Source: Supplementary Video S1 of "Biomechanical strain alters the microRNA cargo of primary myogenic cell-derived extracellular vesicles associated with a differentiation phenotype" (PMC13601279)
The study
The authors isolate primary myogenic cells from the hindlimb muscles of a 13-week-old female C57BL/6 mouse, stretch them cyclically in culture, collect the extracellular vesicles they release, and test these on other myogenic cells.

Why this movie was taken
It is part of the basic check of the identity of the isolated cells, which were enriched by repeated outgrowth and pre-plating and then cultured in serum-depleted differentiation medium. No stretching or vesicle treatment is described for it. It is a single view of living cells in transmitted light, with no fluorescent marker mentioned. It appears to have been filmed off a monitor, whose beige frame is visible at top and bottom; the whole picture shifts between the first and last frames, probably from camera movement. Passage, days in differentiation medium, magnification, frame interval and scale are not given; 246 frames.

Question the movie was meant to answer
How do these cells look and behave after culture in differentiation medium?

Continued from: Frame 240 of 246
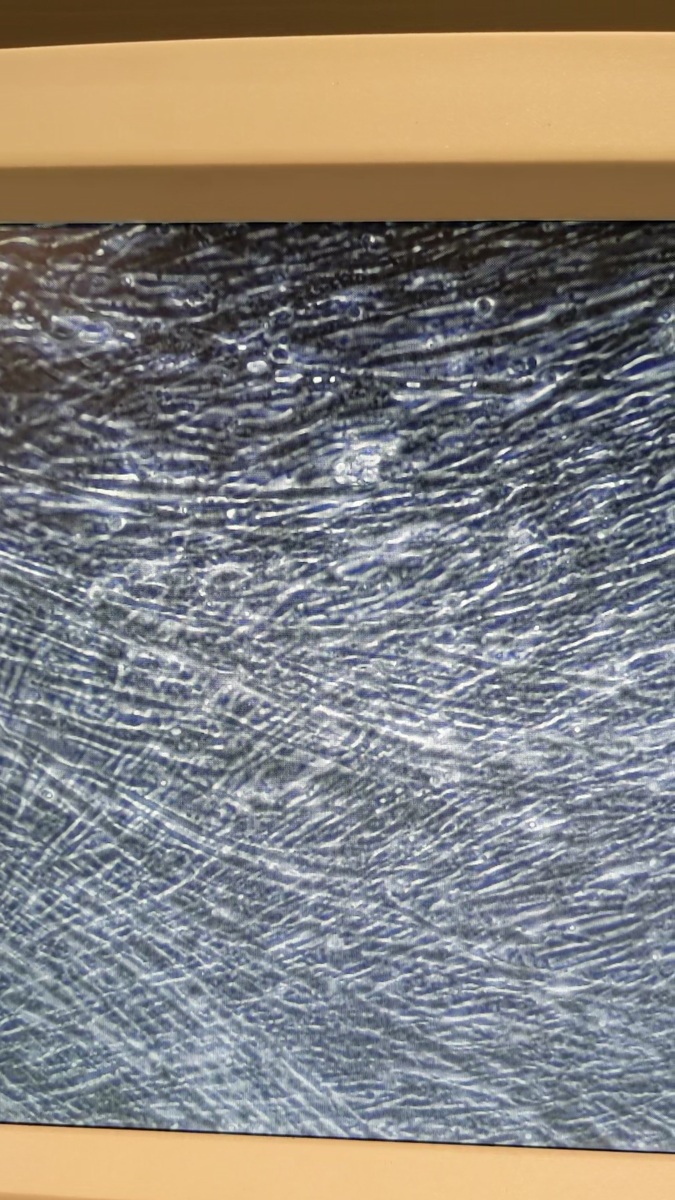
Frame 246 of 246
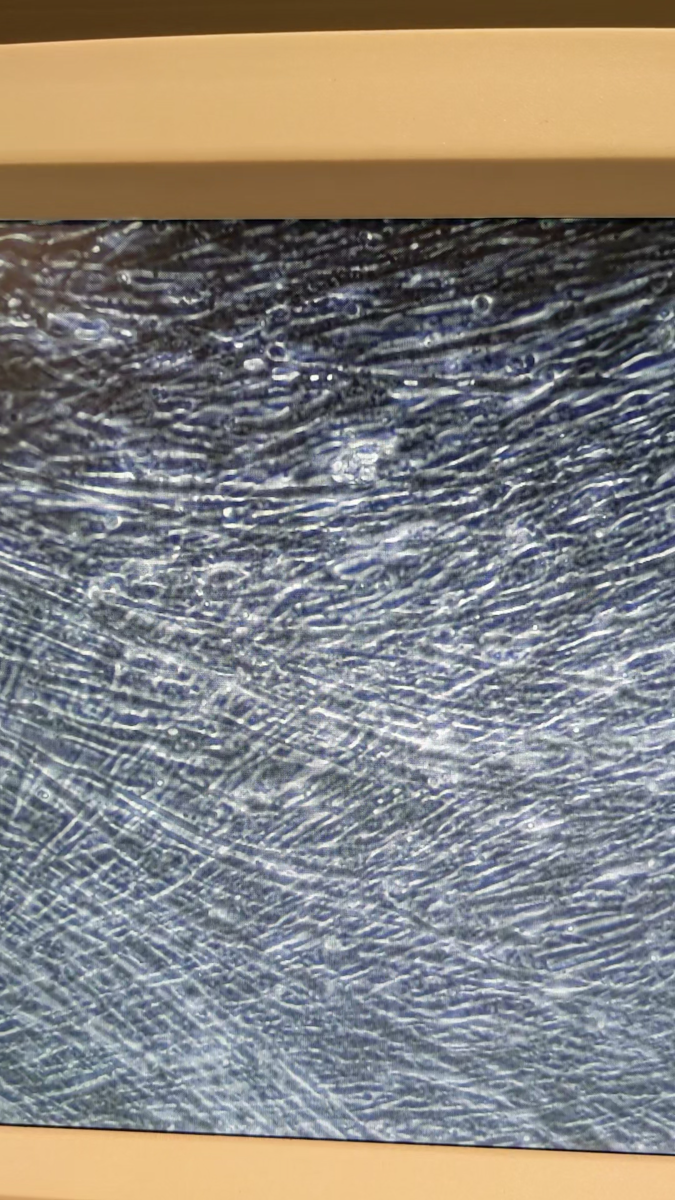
The oblique band completes its twitch and relaxes. It is contracted at frame 240, still holds more than half of its shift at 243, and drops back almost to rest by frames 244 to 246, while the refractile row, the cluster and the crossing bundles show only the small step shared with the monitor's edge. The contracted phase lasts a frame or two longer than in several earlier cycles, although the filmed monitor's coarse refresh makes that difference uncertain. The return is the half of the cycle that passive tugging or a camera jolt would not reproduce in one band alone: probably calcium is pumped back into the sarcoplasmic reticulum, cross-bridges detach and stretched attachments pull the band out again.

The culture therefore ends as a dense, aligned sheet in which some strands behave as excitable, contracting myotubes, while many others, especially across the crossing bundles, show little or no movement. Those may be unfused cells, fibroblasts, immature myotubes or firmly anchored ones, and need nuclear and myosin heavy chain staining to tell apart.

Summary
Satellite-cell-derived myoblasts typically leave the cell cycle when serum falls, align, fuse into myotubes and build sarcomeres driven by calcium release. At frame 1 the culture is already confluent: long, thin cells run in sweeping bands, two sets cross in one region, and round refractile cells lie scattered, in a row and in one tight cluster. Crowding and contact guidance probably set this order.

Within this fixed arrangement, separate strands twitch spontaneously. A broad oblique band contracts from frames 39, 71, 101, 134, 169, 204 and 239, every 30 to 35 frames. A curved strand that converges with it fires from about frames 49, 96, 136, 176 and 219. Several slender strands keep rhythms of their own, and the strand carrying the refractile row contracts strongly only once, at frame 186. Each movement jumps within a frame or two, returns more slowly and stays mostly within one strand. Camera movement shifts the whole view smoothly as well, and had to be told apart from these local events.

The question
The movie answers the question well for behaviour. The cells form a dense, attached, aligned sheet, and some of them contract and relax repeatedly, with no stretching, nerve or stimulus described. Such fast, reversible, strand-shaped shortening is functional evidence of myotubes with working sarcomeres and calcium handling; fibroblasts and unfused myoblasts would not be expected to do it. In other cultures, fused myotubes contract spontaneously together with recorded electrical potentials (PMC5095645).

It does not show that every cell is muscle. Much of the sheet, including most of the crossing bundles, hardly moves. Fusion is implied rather than seen, because nuclei and striations are unresolved, and voltage and calcium are not reported. If filmed near 30 frames per second, the oblique band beats about once a second, but the rate is not stated.

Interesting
First, neighbours beat independently. The lag between the oblique band and the curved strand varies, and even changes sign, so neither drives the other. This fits loss of gap-junction coupling in myotubes, and I am fairly confident of it. Calcium imaging with a gap-junction blocker and tetrodotoxin would test whether each strand has its own membrane pacemaker.

Second, at frames 186 to 188 several separate strands move together. The refractile row shortens by about 2 to 2.5%, and the round-cell cluster is carried along. A branched myotube, residual electrical coupling or mechanical pull could each explain this; I am unsure which. Membrane labelling with fast calcium imaging would separate them.

Third, these cells strain each other without any machine. If similar spontaneously twitching cultures supply vesicles, unstretched controls would not be mechanically silent, and contraction itself might change what is released. This is a guess; collecting vesicles with and without a contraction blocker would test it. The round cells could also be dying and add apoptotic vesicles, so viability should be checked at collection.

